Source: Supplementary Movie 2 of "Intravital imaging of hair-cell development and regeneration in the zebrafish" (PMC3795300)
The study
A methods paper on long-term confocal and light-sheet (SPIM) imaging of the lateral line, a surface sensory system whose organs, the neuromasts, contain hair cells, in living, anaesthetised zebrafish.

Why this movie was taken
To demonstrate multi-day, two-channel SPIM of lateral-line development; no hair-cell ablation is mentioned. The fish is Tg[Cldnb:mGFP; atoh1a:tdTomato] injected with Histone2B-GFP RNA. Top, GFP channel in grey: all nuclei, plus membranes of lateral-line cells (migrating primordium, neuromasts, interneuromast cells). Middle, tdTomato in grey: cells that activate atoh1a, including hair-cell progenitors and young hair cells. Bottom, merge: GFP green, tdTomato red. Frames are maximum projections. Each image's brightness is normalised independently, so intensities cannot be compared over time. The clock runs from 0.00 to 54.67 h in the usable frames (caption: 68 h). The printed 0.3 mm scale bar seems too large, as the paper gives a mature neuromast a diameter of about 50 µm.

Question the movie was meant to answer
How do lateral-line cells arrange themselves over time, and where and when is the atoh1a reporter seen?

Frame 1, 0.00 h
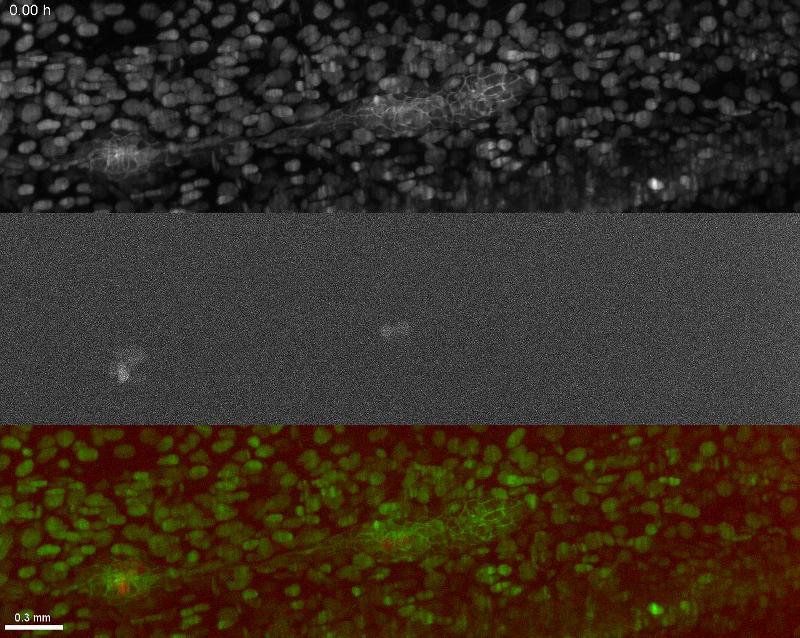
The posterior lateral-line primordium is a cohesive group of epithelial cells that migrates along the fish's flank toward the tail and builds sense organs as it goes. In other studies, its cells follow a stripe of the chemokine Cxcl12a. Wnt signalling keeps the leading cells proliferative, while FGF signalling gathers the trailing cells into rosettes. FGF also promotes atoh1a expression, which Notch-mediated inhibition restricts to central hair-cell progenitors. Rosettes are then left behind as neuromasts, linked by interneuromast cells. The movie asks how this arrangement develops over days and when the atoh1a reporter appears in it.

Deposition is already under way. One neuromast has settled, its Cldnb:mGFP-outlined cells converging on a bright centre where their apices probably meet. A thin strand of interneuromast cells runs from it to the primordium, so the tail should lie ahead of the primordium's far end. Faint tdTomato marks a small central group in the neuromast and about two cells in the primordium's trailing part, but none detectably in its leading part. Hair-cell fate has thus probably begun before that trailing group is deposited. Because tdTomato takes time to mature and the signal is near noise, atoh1a may already be active in cells that still look dark. The surrounding Histone2B-GFP nuclei belong to skin and other tissues.

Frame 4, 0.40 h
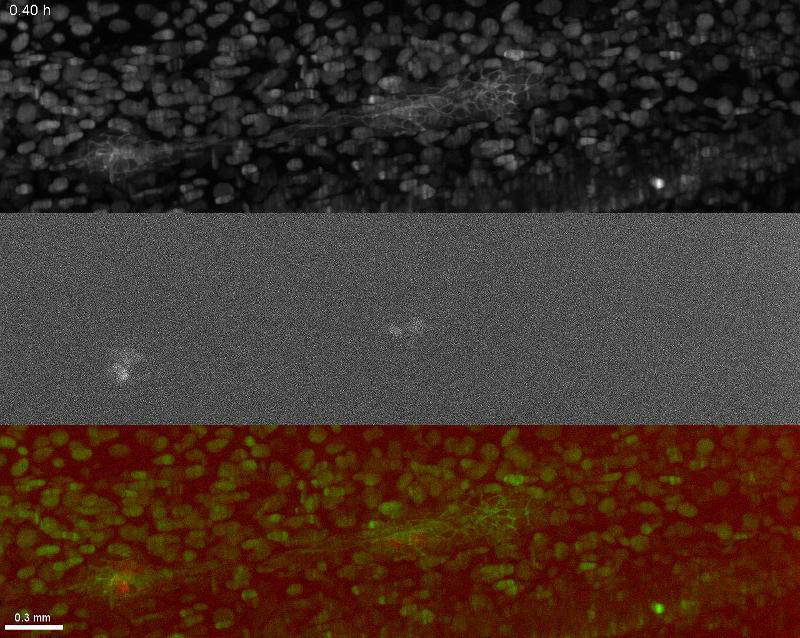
The primordium is still creeping tailward as a connected sheet, carrying its young hair-cell progenitors with it. Its two faintly tdTomato-positive trailing cells advance by most of a cell width in 24 minutes, mostly in the later part of the interval, while the labelled group in the settled neuromast stays put. The leading edge gains a similar distance, so the trailing group has not yet detached. Using a neuromast of about 50 µm as a ruler, this is very roughly 20–25 µm/h, slower than the roughly 0.8 µm/min (about 50 µm/h) reported for this migration (PMC7688310); temperature or mounting could contribute.

Cldnb:mGFP outlines change shape within the primordium, as expected if cells shift against their neighbours while staying attached. The two labelled cells move a few micrometres farther apart, perhaps from such shifting, because the front one advances more than the rear one. No additional tdTomato-positive cells are detectable, and the leading part remains dark, so reporter activity stays restricted to the trailing rosette region and the neuromast centre.

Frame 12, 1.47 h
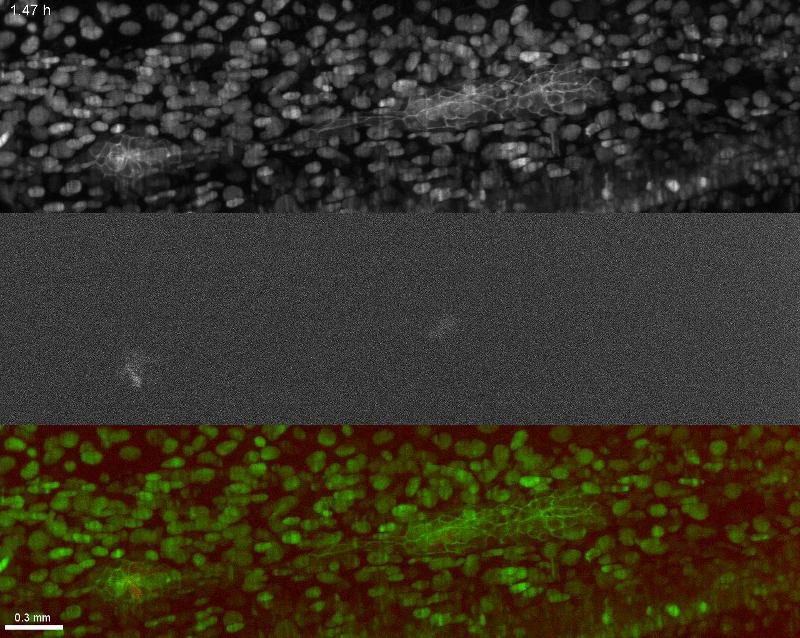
The primordium keeps migrating tailward and is probably stretching, its front outrunning the trailing group that should form the next neuromast. Measured against the settled neuromast, which removes a small shift shared with the surrounding tissue, the leading edge gains roughly twice the distance of the two faint tdTomato-positive cells, very approximately 40 versus 15 µm/h. The front's edge is hard to place, so the ratio is uncertain. Such a lag would fit trailing cells slowing before deposition; in other studies, they change chemokine-receptor expression and respond less to the guidance cue. The group has not detached, and the interneuromast strand behind it has lengthened.

Cldnb:mGFP outlines converge in a trailing and a more leading cluster, suggesting two rosettes, though only the trailing one has detectable tdTomato. Its labelled cells now lie closer together, so their earlier apparent separation was not lasting. The weaker-looking tdTomato cannot be read as loss of atoh1a activity.

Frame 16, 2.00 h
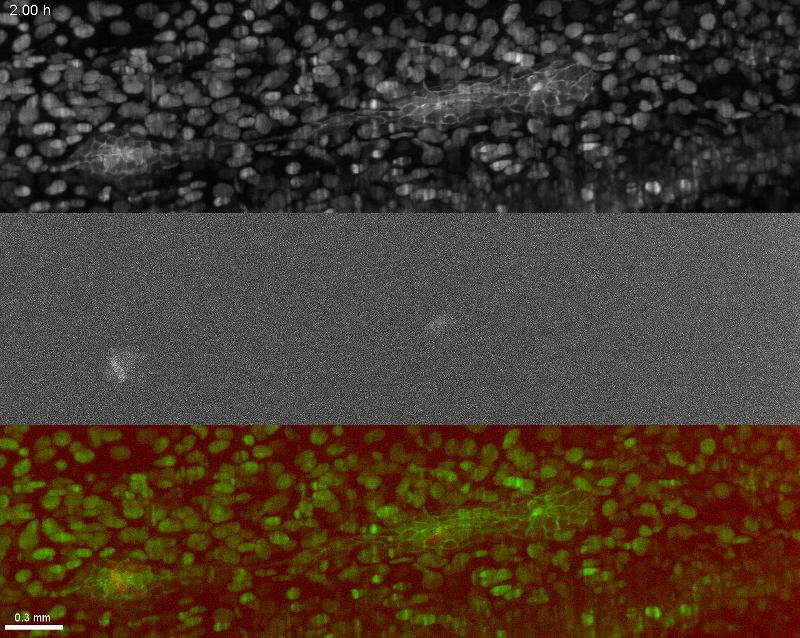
The primordium is probably consolidating a second rosette ahead of the tdTomato-positive one while it keeps creeping tailward. In its leading half, Cldnb:mGFP outlines now radiate from a sharper bright focus, as expected if cells narrow their apices and gather them at a common point. In other studies, FGF signalling drives this apical constriction. A projection cannot exclude a bright nucleus adding to the focus.

The whole field slips backward, so I measure against the settled neuromast. On that basis the labelled trailing cells, the new focus and, less certainly, the front all advance by similar small amounts, roughly 5–10 µm/h. The earlier apparent stretching therefore did not continue and may partly have reflected the poorly defined front. The trailing group remains attached.

tdTomato stays confined to this group and the neuromast's central cells. The leading rosette remains dark, consistent with rosette assembly preceding detectable atoh1a reporter signal.

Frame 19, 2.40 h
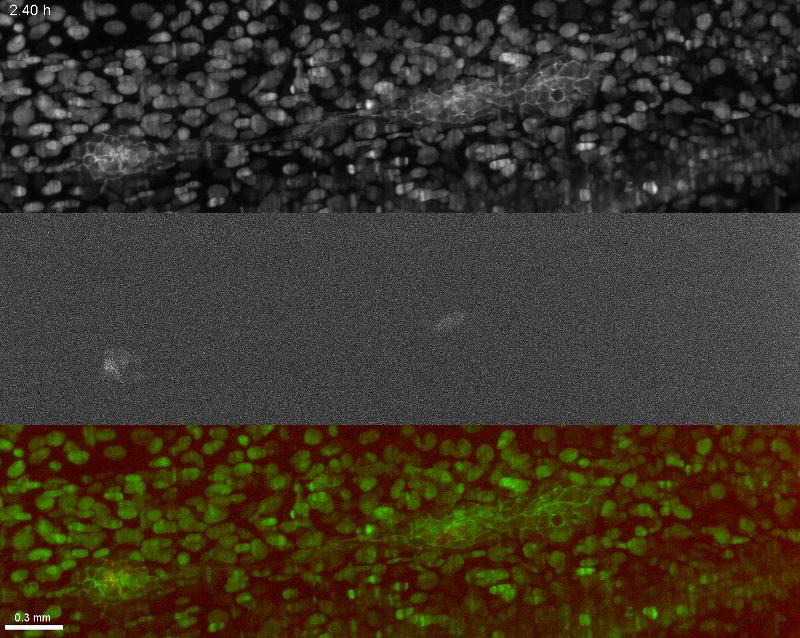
The primordium is migrating tailward as a unit, faster than in the last interval. Measured against the settled neuromast, its tdTomato-positive cells advance very roughly 30 µm/h and its front a little less, while the group stays joined to the interneuromast strand. Trailing cells are therefore not yet lagging as they should when deposition begins.

Leading cells are also rearranging. The sharp Cldnb:mGFP focus is still present at 2.13 h, weakens at 2.27 h and is hard to find at 2.40 h, while one nearby cell becomes a distinct round outline with a dark interior. That cell may be rounding up to divide, as is common in this proliferative region, but no condensed Histone2B-GFP figure or daughter pair is visible, so a small lumen or a change in projected cell shape remains possible. Because the focus is missing at only one time point, the outlines around it still converge, and the rounding cell lies beside it, this is weak evidence that the leading rosette has come apart.

tdTomato remains confined to the trailing group and the neuromast's centre, so no new hair-cell progenitors are detectable.

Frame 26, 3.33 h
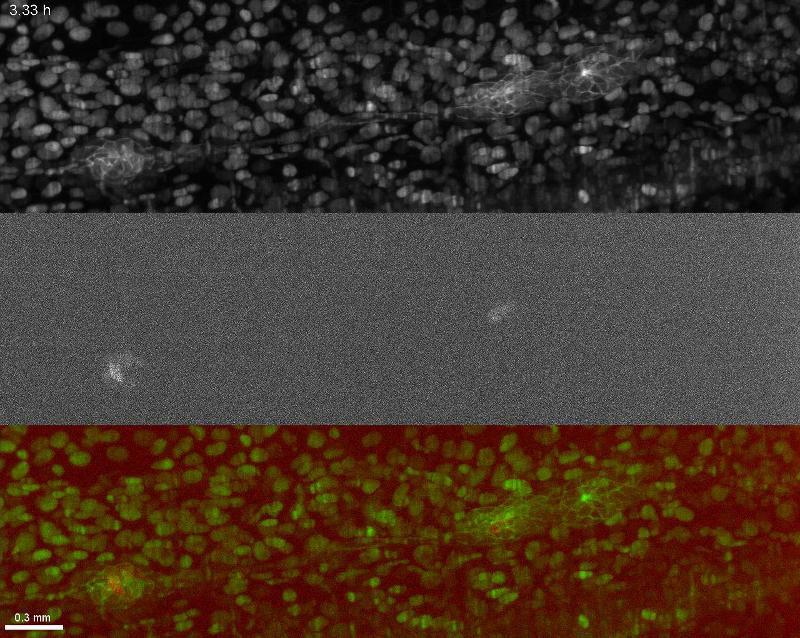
The primordium is keeping a leading rosette while it migrates tailward as one piece. The round, dark-centred cell loses its distinct outline within about 8 minutes, with no daughter pair visible, so division remains unproven. Already by 2.5 h the Cldnb:mGFP outlines gather again on a focus, and it brightens to 3.33 h while moving with the primordium. That fits apices held together by constriction, perhaps around a small shared lumen. The gap in the focus lasted no more than about 16 minutes, so it may have been brief remodelling or a poorly captured time point rather than failed assembly.

Measured against the settled neuromast, the tdTomato-positive trailing cells advance about 35 µm/h, slower at first. The trailing group's rear edge keeps pace and the front gains no clear lead, so deposition has not begun. The interneuromast strand lengthens behind them.

tdTomato stays central in the neuromast and confined to the trailing group, while the leading rosette remains dark. This again suggests that rosette organisation precedes detectable atoh1a reporter.

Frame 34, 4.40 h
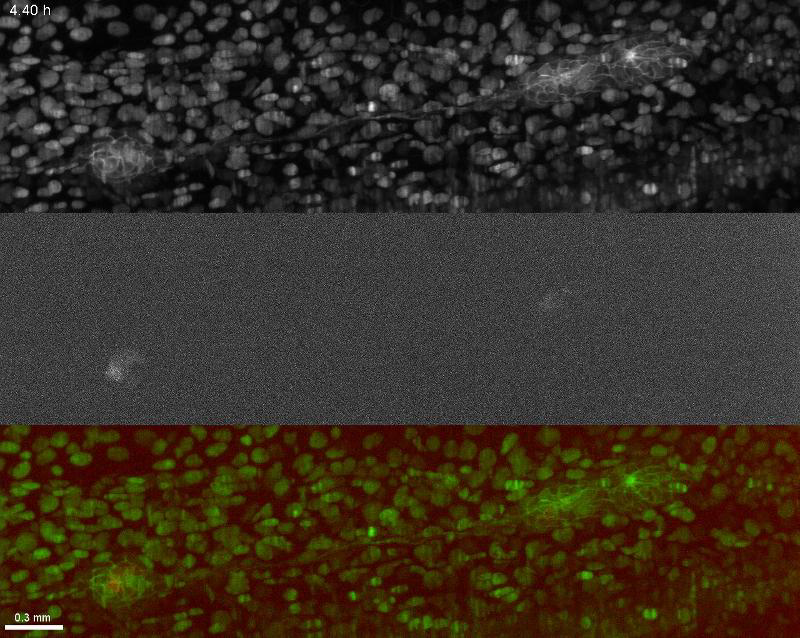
The primordium is still migrating tailward as one cohesive tissue, now at a fairly steady pace. Measured against the settled neuromast, the tdTomato-positive trailing cells and the leading rosette's focus both advance roughly 35 µm/h. The rosette leads slightly at first and the labelled cells then make up the gap, so the trailing group is still being carried along rather than slowing for deposition.

The trailing group is remodelling as it moves. Its Cldnb:mGFP outlines briefly gather on a sharper focus, then elongate along the migration axis. From about 3.9 h, its tdTomato-positive cells form a streak along that axis, probably because they are being stretched or shifting past neighbours. The leading focus persists throughout, strengthening the case for a maintained rosette, although it still lacks detectable tdTomato.

Behind the group, interneuromast cells form a longer, nearly continuous strand. This movie cannot separate newly deposited cells from stretching of existing ones; both probably contribute.

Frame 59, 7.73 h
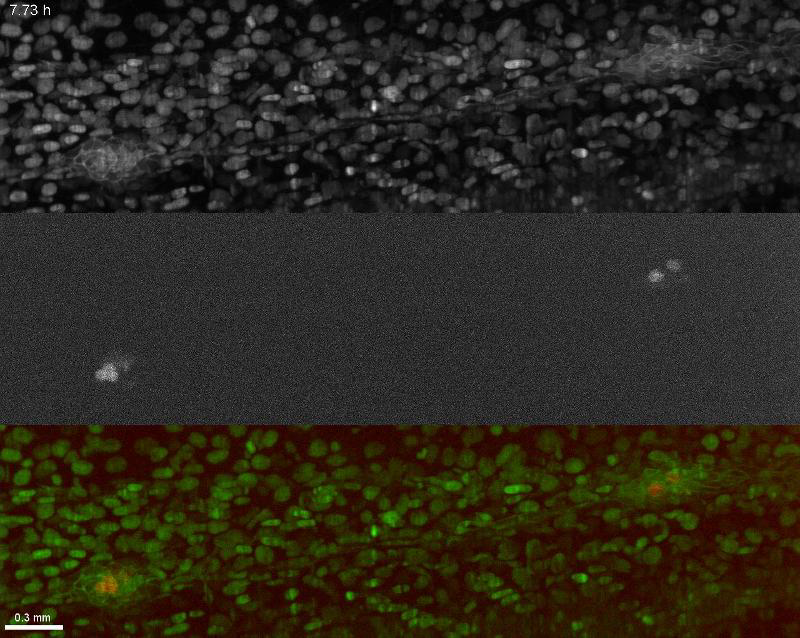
The trailing rosette is now being left behind as the second neuromast. The leading rosette pulls ahead first: from about 5 h its focus moves at roughly 45 µm/h while the tdTomato-positive cells continue at about 30–35 µm/h, so the gap between them grows by about half by 6.5 h. The labelled cells themselves slow only from about 6.4 h, to perhaps 15–20 µm/h by the end, and the leading focus passes out of view by about 7.2 h. Between the two, Cldnb:mGFP outlines stretch into long, thin profiles, probably a neck of cells that will become interneuromast cells. Deposition thus looks like gradual lagging and stretching rather than an abrupt break, and the group has not clearly stopped. Beside the leading focus a cell briefly shows a large round outline at about 6.8–6.9 h, perhaps rounding up to divide.

The trailing group's reporter-positive cells also resolve from a faint streak into two distinct spots between about 6.1 and 6.7 h. Within each frame their signal approaches that of the settled neuromast, so tdTomato is probably accumulating in two hair-cell progenitors during deposition. Other work describes a single atoh1a-expressing precursor per forming organ (PMC5235355), so these may be sisters, but no division is visible. In the settled neuromast, labelled cells remain a compact central cluster, and the leading rosette stayed dark while in view.

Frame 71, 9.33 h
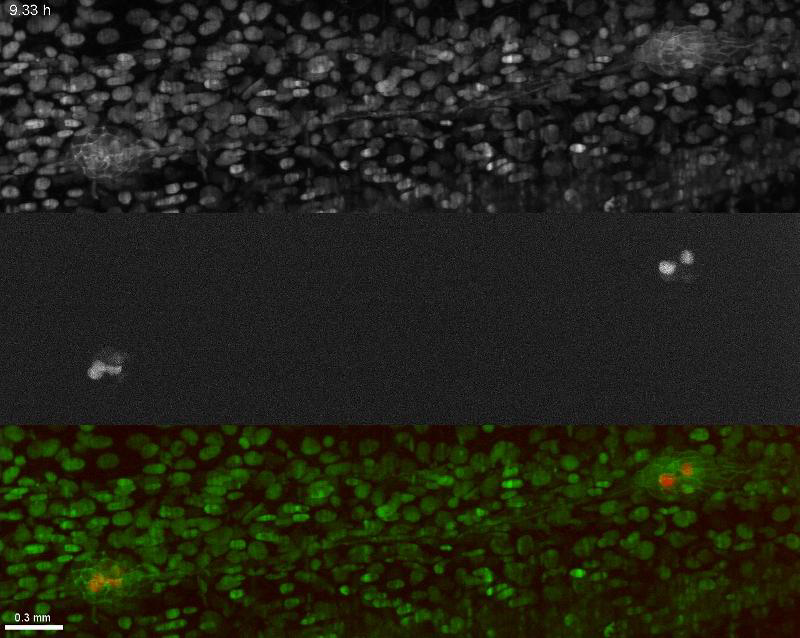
The second neuromast is settling: measured against the older one, its two tdTomato-positive cells still advance at first, perhaps 15–20 µm/h, then almost stop after about 8.3 h. Deposition is therefore essentially complete here. The Cldnb:mGFP-outlined group changes from an elongated mass to a rounder dome of polygonal cells, probably because pulling from the departed primordium relaxes and cell–cell adhesion rounds the organ. Thin cells still extend from both ends, keeping it linked into the interneuromast chain.

Its two labelled cells become sharper and at least as bright as those in the older neuromast within the same frame, so tdTomato has probably continued to accumulate as these progenitors differentiate. They remain separate, and neither visibly divides.

In the older neuromast, the compact labelled cluster becomes two-lobed along the body axis from about 8.5 h, with a narrow bridge at 9.33 h. Cells may be separating or a progenitor dividing, but overlap and motion during stack acquisition could produce the same shape.

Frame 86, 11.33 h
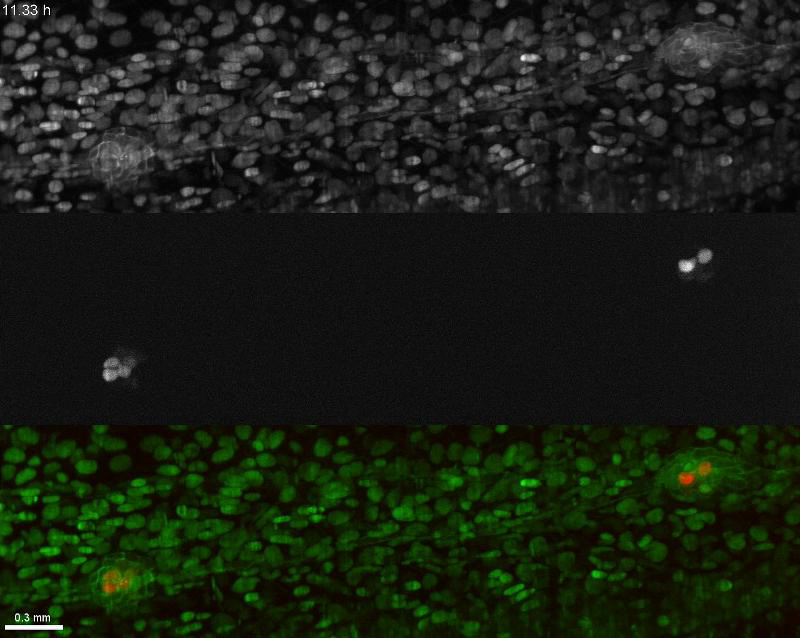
The older neuromast is probably adding hair cells. The two-lobed tdTomato cluster loses its bridge by about 10.0 h, while its head-side lobe lengthens across the body axis. By about 10.4 h that lobe resolves into two closely apposed bodies, which persist to 11.33 h beside a third on the tail side. A progenitor dividing into paired hair cells would fit, as known from other neuromast studies. No mitotic figure is visible, however, so two overlapping cells could simply have moved apart. A dimmer neighbouring patch may be a younger reporter-positive cell. Around them, Cldnb:mGFP outlines form a rounder organ with a small bright centre, probably gathered apices.

The second neuromast has essentially stopped relative to the older one, with only a few micrometres gained in 2 h, confirming deposition. Its two labelled cells stay separate and undivided, with a faint third patch beside them. tdTomato stands out more strongly from background, consistent with continued accumulation, while the interneuromast strand remains unlabelled.

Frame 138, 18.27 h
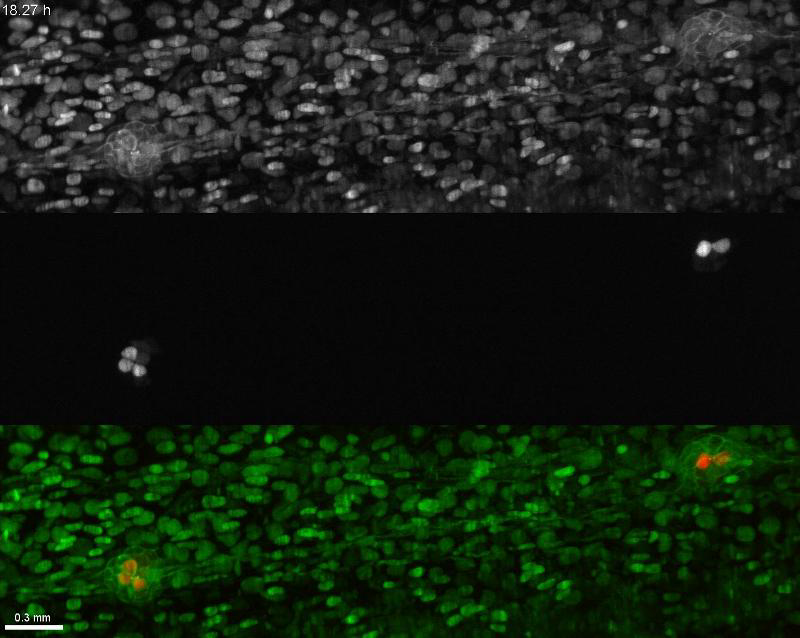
Both neuromasts are now fixed in place and maturing, and their existing hair-cell progenitors rearrange more than they multiply. The spacing between the organs changes by less than about a cell diameter in 7 h, so deposition is finished.

In the older neuromast, the three bright tdTomato bodies reorganise. The tail-side cell slides ventrally around the head-side pair by about 13.6 h, and by 16 h clear gaps divide the trio. They are probably adjusting contacts with each other and with support cells; position exchanges between young hair cells are known from other studies. One body looks faintly notched late on, but division is unproven. Dim neighbours remain dim, so recruitment appears slow here.

In the second neuromast, the two bright cells lean together and seem to touch from about 13.6 h, revising their earlier separateness. A faint patch persists beside them, and the Cldnb:mGFP-outlined organ becomes rounder. Bright tdTomato stands out further above background, consistent with continued accumulation, while the interneuromast cells stay unlabelled.

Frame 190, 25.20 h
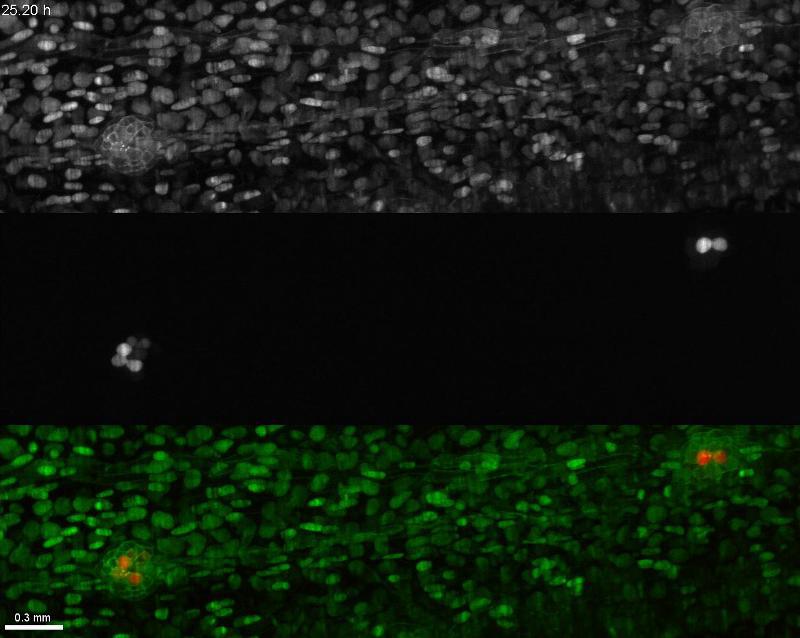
The older neuromast is probably making its next hair-cell pair by division while the first three reporter-positive cells keep maturing. On its dorsal, tail-facing flank, the dim tdTomato patch enlarges by about 21.7 h. At 22.0–22.5 h Cldnb:mGFP outlines a large, round, dark cell at this place, overlapping the dim patch. It is gone as a large outline by 22.7 h, and by 22.8–22.9 h two smaller, equally dim bodies lie there side by side and persist to 25.20 h. Rounding for half an hour, followed at once by a pair, is what a progenitor dividing into sister hair cells should look like, and hair-cell precursors are known to divide this way (PMC6433462, PMC7806267). No chromosomes are visible, and the dim patch and the round outline do not coincide perfectly, so a second cell brightening beside a first is not fully excluded. The earlier "slow recruitment" now looks like a lag before a second wave.

The bright trio keeps its arrangement without dividing, though the ventral cell draws slightly away. Cldnb:mGFP also outlines a crisper polygonal mosaic with small central puncta, probably clustered apices.

In the second neuromast, the tail-side cell changes from elongated to round, leaving two touching, similar cells aligned along the body axis, with no clear newcomer.

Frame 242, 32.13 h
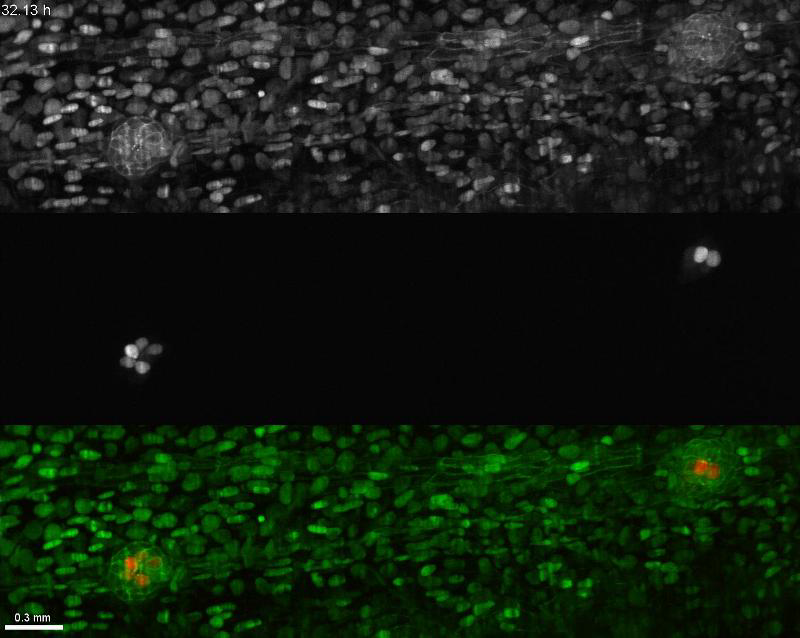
The older neuromast is maturing its second hair-cell pair and spreading its hair cells around a shared centre. The two younger bodies gain tdTomato together, rising steadily from about a quarter to over a third of the brightest cell's signal, and move apart. Their similar brightening supports a sister pair. The tail-side body becomes elongated and points inward, and by about 29.9 h the five form a ring with a darker middle. That fits hair cells becoming flask-shaped, with apices converging and bodies splayed between support cells. Meanwhile the head-side cell of the first trio dims somewhat relative to its two partners. It may be lowering atoh1a activity as it matures, or sinking behind the brightest cell. A very dim patch lies in the ring's tail-ventral gap, but no sixth body clearly emerges.

The second neuromast still has two bright cells. From about 28.7 h its tail-side cell shifts ventrally, so their axis tilts; local contact adjustment and tilting of the whole organ both remain possible. The faint patch on the pair's head-side, ventral flank begins to separate into a head-side and a ventral dim body by about 31–32 h, each only about a tenth as bright as the brightest cell, so younger progenitors may be switching on. Cldnb:mGFP also outlines a broader, rounder dome with central puncta, suggesting continued organ growth and apical gathering.

